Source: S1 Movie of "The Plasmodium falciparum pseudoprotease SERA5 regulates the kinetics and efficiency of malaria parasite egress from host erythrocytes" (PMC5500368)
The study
The authors use rapamycin-induced DiCre recombination to delete the SERA5 gene in cultured blood-stage Plasmodium falciparum, and ask whether SERA5, an abundant protein of the vacuole around the parasite, has a role in egress, the release of daughter merozoites from the host red blood cell.

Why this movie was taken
It compares egress in two populations of clone floxSERA5-1B6. Left panel: control, mock-treated with DMSO. Right panel: rapamycin (RAP)-treated, SERA5-null. Both were grown to mature schizonts (red cells containing many merozoites) and held for 4 h in compound 2 (1 µM), a reversible inhibitor of the parasite kinase PKG that stalls them just before egress. The inhibitor was washed away and imaging began 4.5 min after the first wash. Time-lapse DIC, no fluorescent marker, 37°C, one image about every 5 s. The clock (top left) counts from the start of imaging, 0:00:00 to 0:20:14, about 20 min. Scale bars 20 µm.

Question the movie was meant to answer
Does loss of SERA5 change when or how schizonts rupture and what the merozoites do afterwards?

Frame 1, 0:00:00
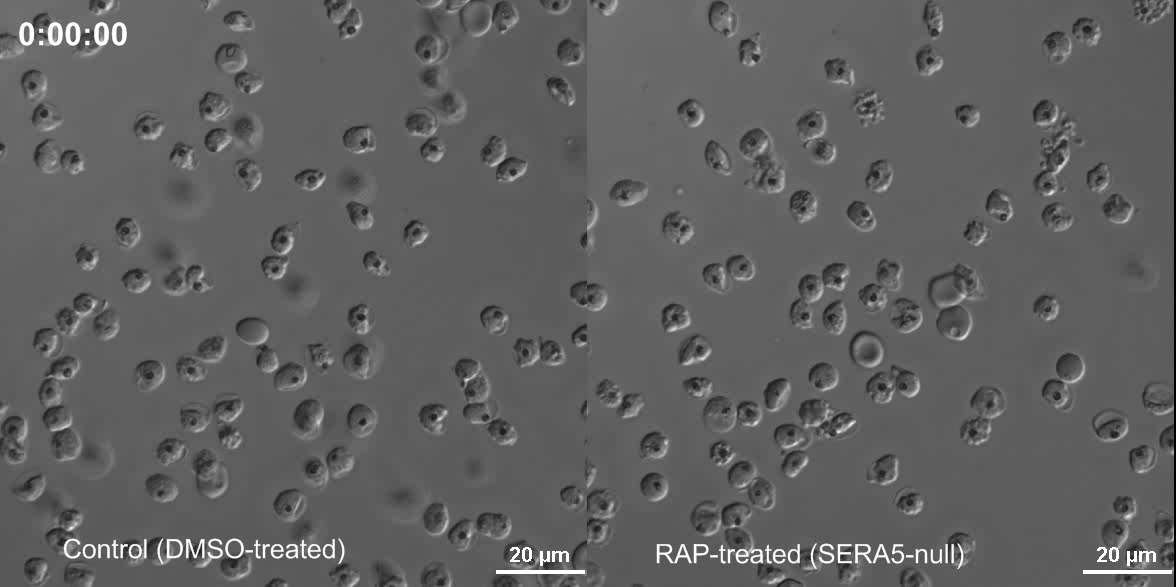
Each lumpy cell is a mature *P. falciparum* schizont: daughter merozoites packed inside a parasitophorous vacuole, itself inside a red cell. The dark spot in most of them is haemozoin, the crystallised residue of digested haemoglobin, and the few smooth cells without it are probably uninfected. From other work, egress begins when the kinase PKG triggers release of the protease SUB1 into the vacuole. SUB1 cleaves SERA5, SERA6 and merozoite surface proteins; the vacuole membrane breaks, then the red cell membrane, whose spectrin skeleton is cut through SERA6, and merozoites scatter to invade. SERA5 resembles a papain-like protease but has serine in place of the catalytic cysteine, so its role is unclear. Compound 2 holds PKG off, and its washout gives both populations a nearly common start, so differences in timing or merozoite dispersal can be attributed to losing SERA5.

At clock zero, 4.5 min after the first wash, most schizonts in both panels are still intact, with pigment and merozoites enclosed. SERA5 is therefore not needed to build a normal-looking schizont. The SERA5-null field already holds a few granular clusters resembling exposed merozoites, some beside intact cells. They may be early egress or schizonts that broke during handling; one frame cannot distinguish these.

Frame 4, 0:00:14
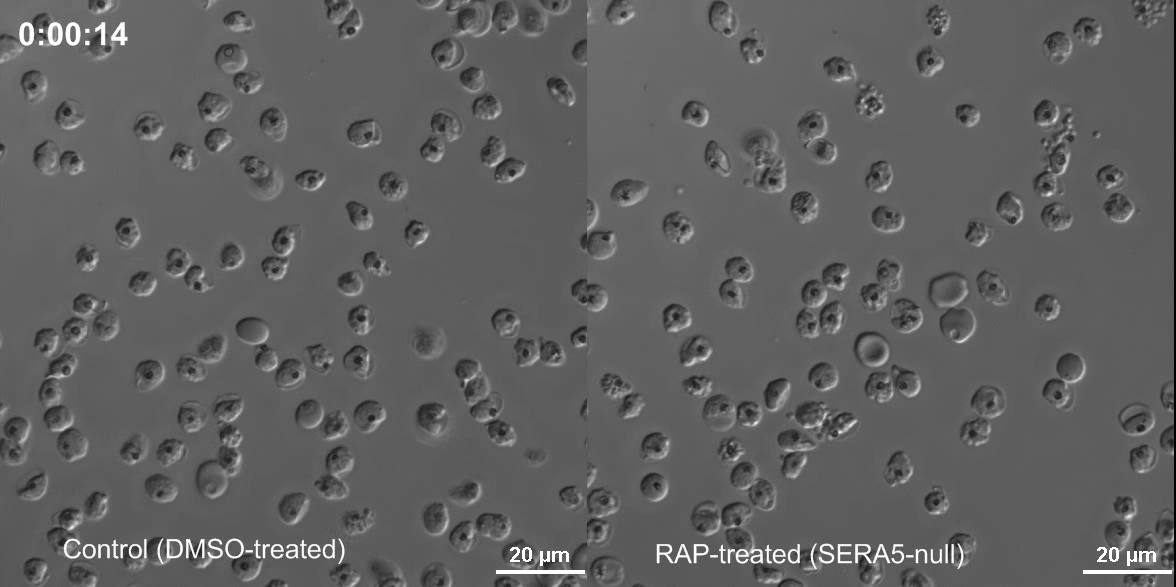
In the SERA5-null population, egress appears to be under way: near the top of the field, a compact schizont turns into a granular cluster of distinct merozoites between about 5 and 10 s. From other work, a sudden gain in merozoite visibility marks rupture of the vacuole membrane (PMC8167364), so this one-frame change may be that step, with the red cell membrane failing at the same moment or soon after. SERA5 is then not strictly required for membrane breakdown. The merozoites remain bunched at 14 s, as do those in an older cluster nearby, but a few seconds cannot establish a dispersal defect.

Most control schizonts still enclose their merozoites and pigment. Cells appearing there are mainly settling into the focal plane, so their arrival is not egress; one granular cluster low in the field came into focus this way, and its rupture cannot be dated. The null population may be slightly ahead, but one event is too few to show earlier egress.

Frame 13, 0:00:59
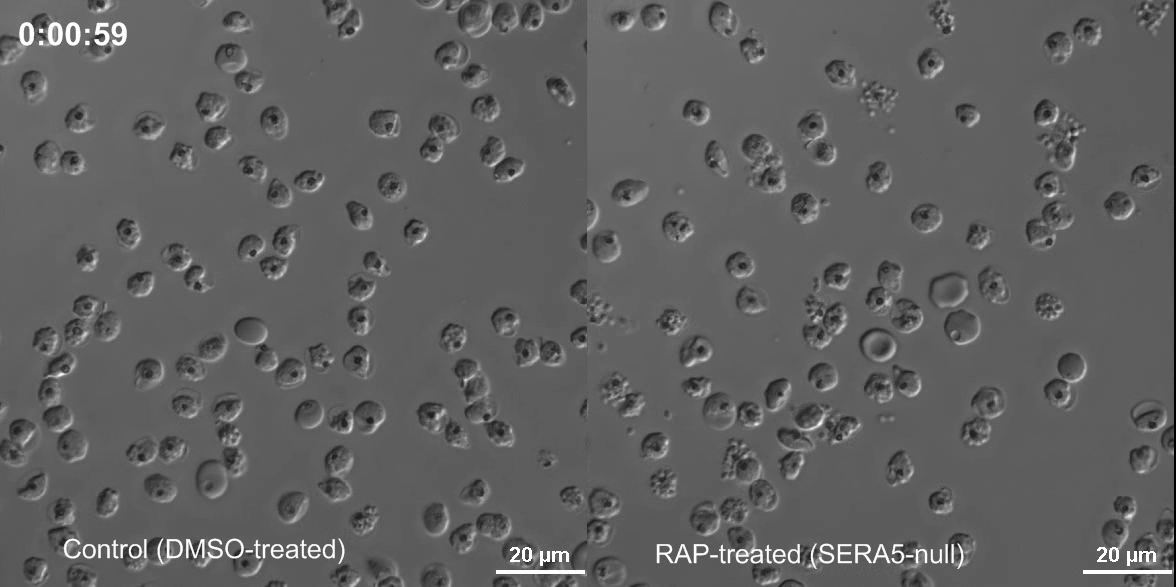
The SERA5-null schizonts are now rupturing in quick succession while the control stays almost quiet, which strengthens the earlier hint that the null population is ahead. By 19 s, one schizont in the central group has given way to a granular cluster of merozoites. At least five others, scattered across the field, follow by 59 s. Their scatter suggests each schizont completes its own PKG-to-SUB1 sequence independently after washout. SERA5 may normally restrain a late step, though a small difference in maturity or washing could also give the null population a head start.

The change to a granular cluster is abrupt, but separation is slower. The cluster near the top of the null field loosens over tens of seconds and sheds a few merozoites, yet most remain grouped; the newer clusters also stay bunched, some around residual pigment. This could reflect poor dispersal, but the control has no clearly timed rupture for comparison: its new lumpy cell settled into focus, and most schizonts remain intact.

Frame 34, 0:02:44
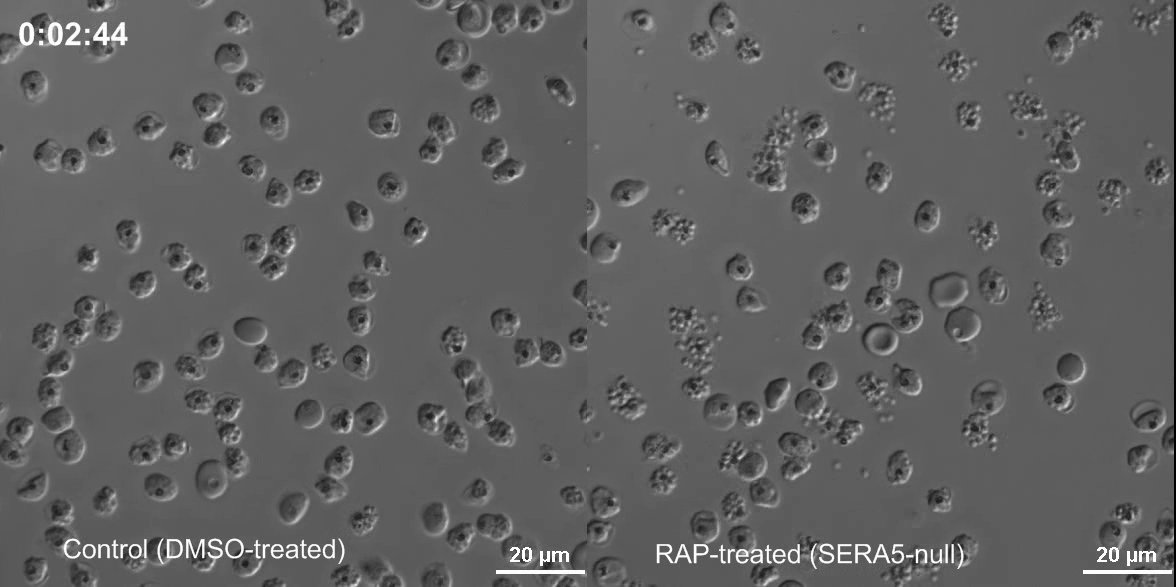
The SERA5-null schizonts are now egressing as a wave: at least a dozen more have clearly opened across the field, and several others have turned granular but compact, while no control schizont clearly ruptures. That gap is harder to blame on one or two over-mature cells and favours SERA5 delaying egress, though uneven washout or staging is still possible. The controls are not idle: in some, merozoites sharpen into a rosette around the pigment from about 2 min while the cell outline stays closed, probably the rounding-up that precedes egress in other work (PMC10325081). Smooth, apparently uninfected cells in the null field stay intact, which argues against general lysis.

Opening remains quick. A schizont below the central group is whole at 1:50 and a merozoite cluster by 2:09, while its touching neighbour stays closed, so the timer still looks cell-autonomous.

Dispersal is much slower. The cluster to the right of that group, already granular at 0:59, only gradually loosens and elongates by 2:44, and most other clusters also remain together. The merozoites may be held by uncleared membrane, cytoskeletal remnants or surface adhesion, none of which DIC can distinguish. Whether this is abnormal awaits control ruptures.

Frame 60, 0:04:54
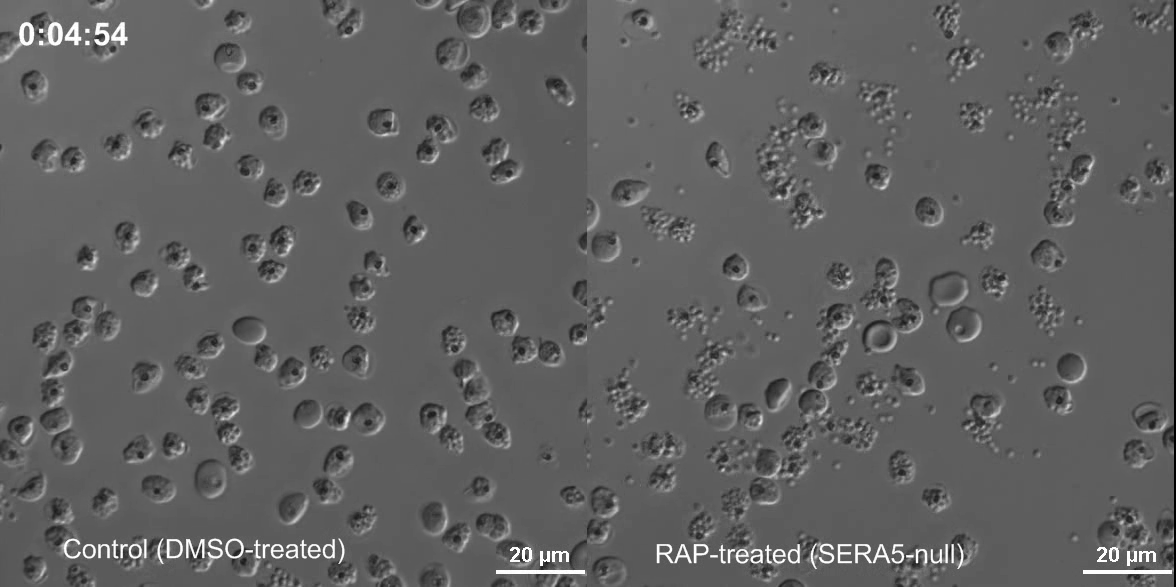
The control population now makes its first visible releases, minutes behind the SERA5-null wave. Between 4:34 and 4:44 one or two control schizonts at the lower margin open, and merozoites from another spill in at the lower left edge. At mid-field, a pigmented control schizont in a short vertical chain turns granular at about 4:30 but stays compact through 4:54, so its red cell membrane probably still holds. From other work, a sudden gain in merozoite visibility marks vacuole rupture, before the red cell breaks (PMC8167364). These few events are too recent to show whether control merozoites scatter better.

At least six more null schizonts open. In the central group, one does so by 3:49 and another by about 4:05, while a contacting pigmented cell stays closed; the schizont beside the smooth cells opens between 4:09 and 4:34. This again fits separate timers, with opening taking seconds.

More free merozoites now dot the null field, so some detach, yet the isolated cluster right of centre, granular since 0:59, has spread only slightly. A pigmented schizont touching another cluster loses its clear rim from about 3:04 and tightens, probably as its host cell shrinks around the vacuole. Because that cell is already infected, this is not evidence of invasion, and I see no entry.

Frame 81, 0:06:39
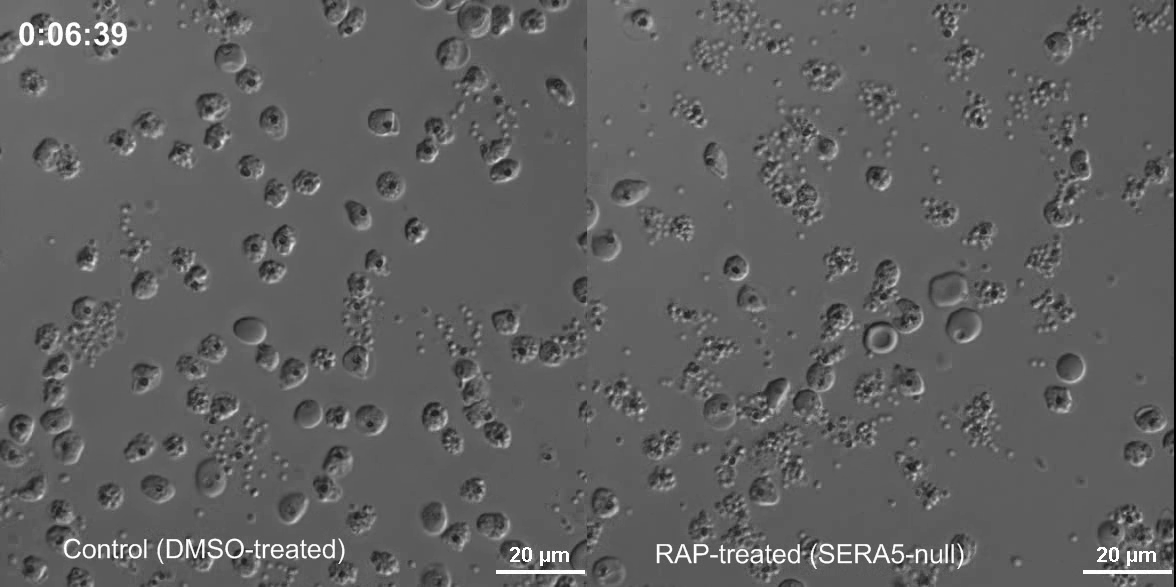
The control schizonts have now entered their own egress wave, and their merozoites disperse far better than the SERA5-null ones. At least five more control schizonts open after 5:10, beginning with two by 5:30. Within about 30 to 60 s their merozoites scatter singly across roughly 15 to 20 µm, even between neighbouring cells. Control release comes in two visible steps. The chain schizont that turned granular near 4:30 stays compact until about 5:30 and then bursts within 5 to 10 s; another turns granular by 5:24, holds for nearly a minute and bursts at 6:19. The first step is probably vacuole breakdown inside a still-intact red cell, and the second red cell rupture.

The null wave is thinning as few closed schizonts remain. Two on the right of the field, whole at 6:04, are clusters by 6:20 and still bunched at 6:39. One of these is granular within its outline for only about 5 s before the edge turns ragged, with no outward burst. A null cluster above the central group, already granular at 4:54, also barely spreads.

Losing SERA5 thus seems to give early but inefficient release. Perhaps the surrounding membranes fail prematurely or incompletely, leaving merozoites tethered or without the normal outward burst; DIC cannot separate these, or exclude adhesion.

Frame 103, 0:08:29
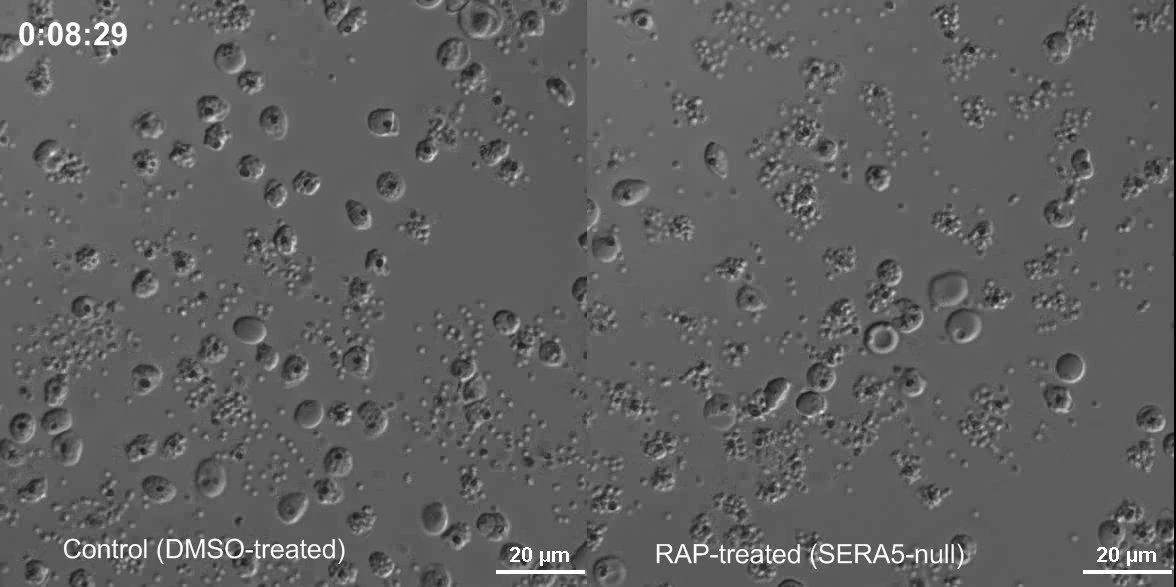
The control wave is now at full pace, and its merozoites are clearing the ruptured cells within tens of seconds. In a touching pair left of centre, the lower schizont opens between 6:59 and 7:15; its merozoites spread out by 7:55, leaving a loose pigment body, while its partner stays compact. In a nearby trio, two open between about 7:15 and 8:00 and the third stays closed, so timing remains cell-autonomous in controls too.

Null egress is thinning out. At least five late schizonts open here, including one left of the central group at about 7:20 and the pigmented cell within that group, closed until about 8:20; the former is still bunched at 8:29. Many older null clusters have hardly changed over these two minutes, although some on the right loosen and free merozoites accumulate. The dispersal defect is therefore partial, as if tethers give way slowly. One control cluster in the upper left, open since about 6:30 beside a closed schizont, also stays bunched, so poor release is not unique to the mutant, just much commoner. Because other controls scatter in the same medium, general stickiness is unlikely; incomplete membrane or cytoskeletal breakdown probably fits better.

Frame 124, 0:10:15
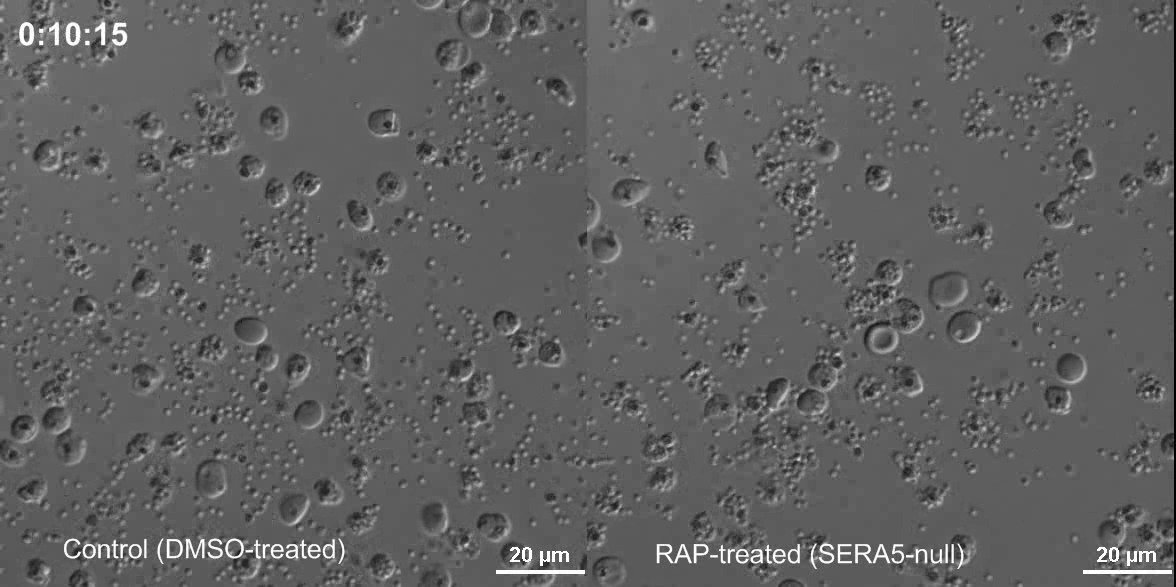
The control wave continues, and most ruptures are still followed by rapid scatter. Two schizonts beside a smooth cell open by 8:49; their merozoites mingle by 9:05 and are largely dispersed by 9:39. Another schizont, above and left of them, stays compact until 9:05, starts to loosen at about 9:19 and spreads by 9:39. The upper member of a touching pair near the top opens around 10:00 to 10:15. One in the upper left is an exception: it opens at about 8:40, yet many of its merozoites are still clumped around pigment at 10:15. The smooth cell stays intact amid the merozoites beside it, so release is not lysing bystanders, and I see no clear invasion.

Many control schizonts remain closed, so exit from the PKG block is spread over minutes. The null population has few candidates left, and several pigmented cells persist unopened, perhaps immature or non-viable.

Null clusters on the right and below the central group loosen further, yet many remain recognisable minutes after opening. Persistence alongside slow shedding favours a delay over a permanent block, probably from remnants that give way gradually, although adhesion between merozoites remains possible.

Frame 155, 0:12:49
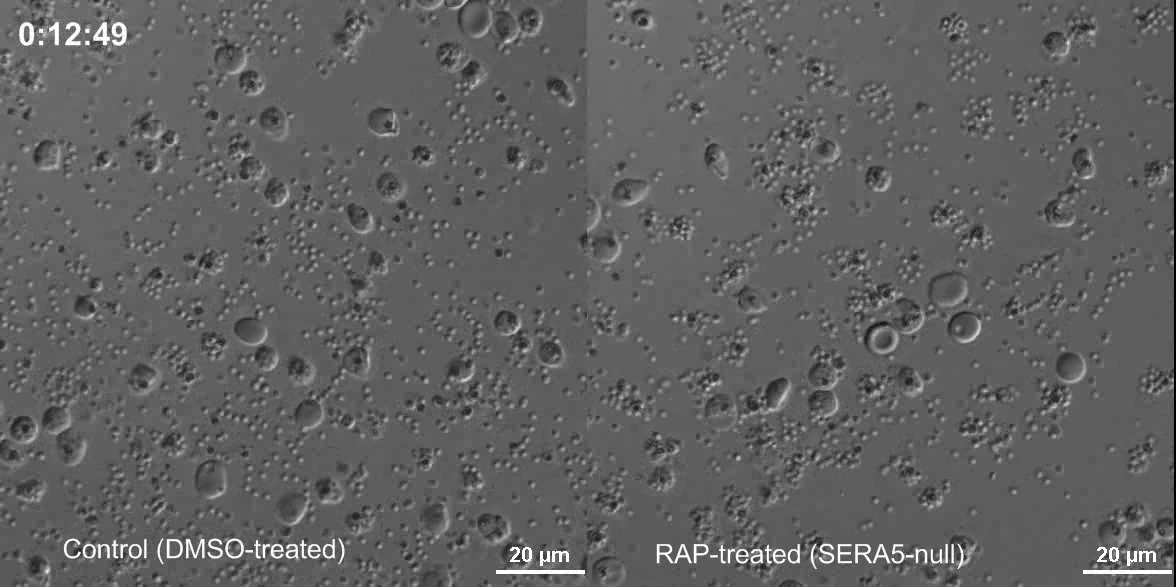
The control population is still leaving the PKG block one schizont at a time. One left of centre opens by 10:39 and has mostly shed its merozoites by 11:30. In a touching pair above it, one partner opens between about 11:15 and 11:30 and scatters by 11:59 while the other stays closed. Dark haemozoin bodies, presumably the residual bodies left when merozoites bud, remain after the merozoites leave. Release is not uniformly clean, however: a schizont beside the smooth oval cell loses its closed outline at about 10:20 but stays bunched, and another cluster above it remains around its pigment through 12:49.

In the SERA5-null population, at least two stragglers appear to open between about 10:39 and 11:04, one atop the central group and one below a smooth cell, so a few schizonts were still viable and late. Many older clusters barely change, while some on the right loosen. With egress now overlapping in both populations, their contrast rests increasingly on dispersal: SERA5 probably helps complete the release step, though some controls fail at it too.

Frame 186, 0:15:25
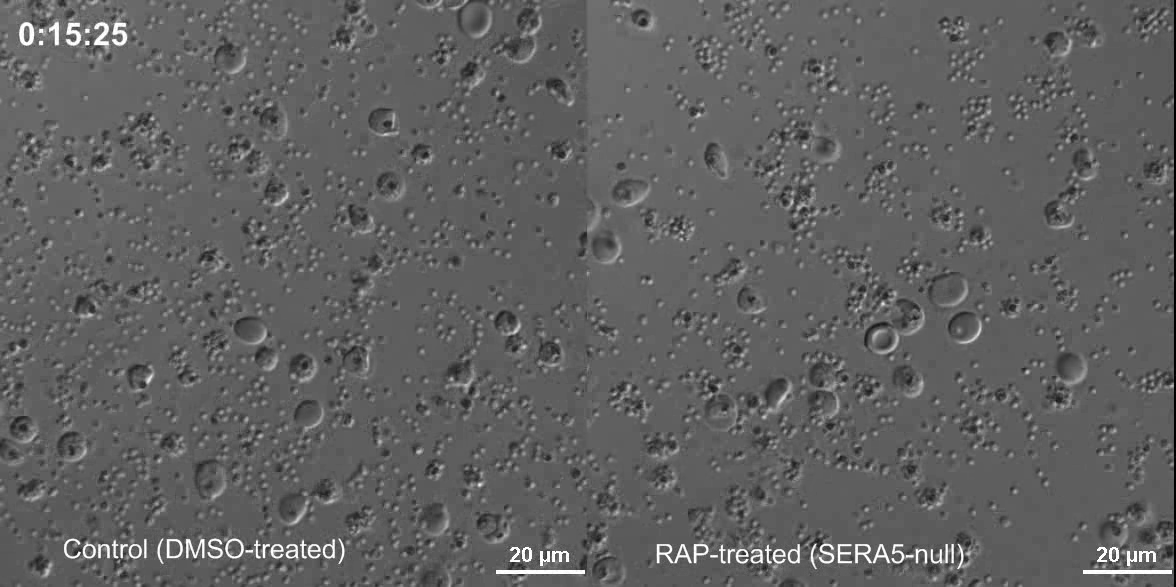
The control population is still egressing, but several ruptures now scatter less cleanly. In the touching group at lower left, one schizont opens by 13:14 and its merozoites have already moved away, while its neighbours stay closed. By contrast, a schizont near the left edge opens just after 14:04, is a merozoite cluster by 14:34, and only partly loosened at 15:25. In the group to its right, one cluster has been open and bunched since about 8:40, while the schizont above it opens at about 15:05 and has had little time to spread. In a touching pair farther right, one opens near 14:30 and remains clumped. These slow leavers may be less fit schizonts with incomplete membrane or skeleton breakdown, but crowding by free merozoites is also possible, and the older cluster shows that slow release is not confined to late egress.

In the SERA5-null population, one isolated pigmented straggler in the upper field opens at about 13:45 and remains bunched at 15:25. Most older null clusters persist with only slight loosening. The dispersal contrast therefore holds overall, but the slow control events overlap with it, so SERA5 loss looks like a shift in release efficiency rather than an absolute block.

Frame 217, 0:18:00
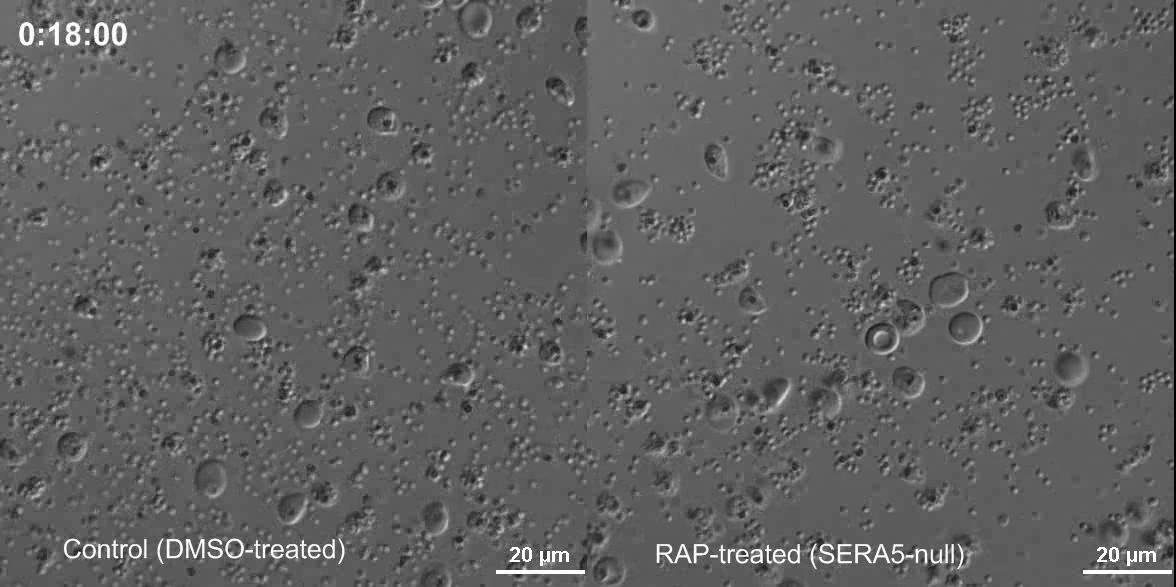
The control population is still egressing vigorously, and its late schizonts can still scatter well, which weakens my suggestion that late leavers are less fit. At mid-left, one schizont is closed at 16:40 and its merozoites are already dispersed at 17:09; one at lower left and one at mid-right go between 17:09 and 17:35 and spread quickly. Beneath the smooth cell, a pigmented schizont opens in that same interval, and its smaller neighbour is whole at 17:35 but a merozoite cluster by 18:00. Rupture therefore remains a fast final step after a widely variable delay. The cluster touching that smooth cell has stayed bunched throughout.

Among the few closed SERA5-null cells, a late one near the top right becomes a grouped cluster by 18:00. Most older null clusters persist while the control field fills with single merozoites. SERA5 thus probably promotes efficient separation after rupture, although these images cannot identify what holds null merozoites together. No invasion is evident.

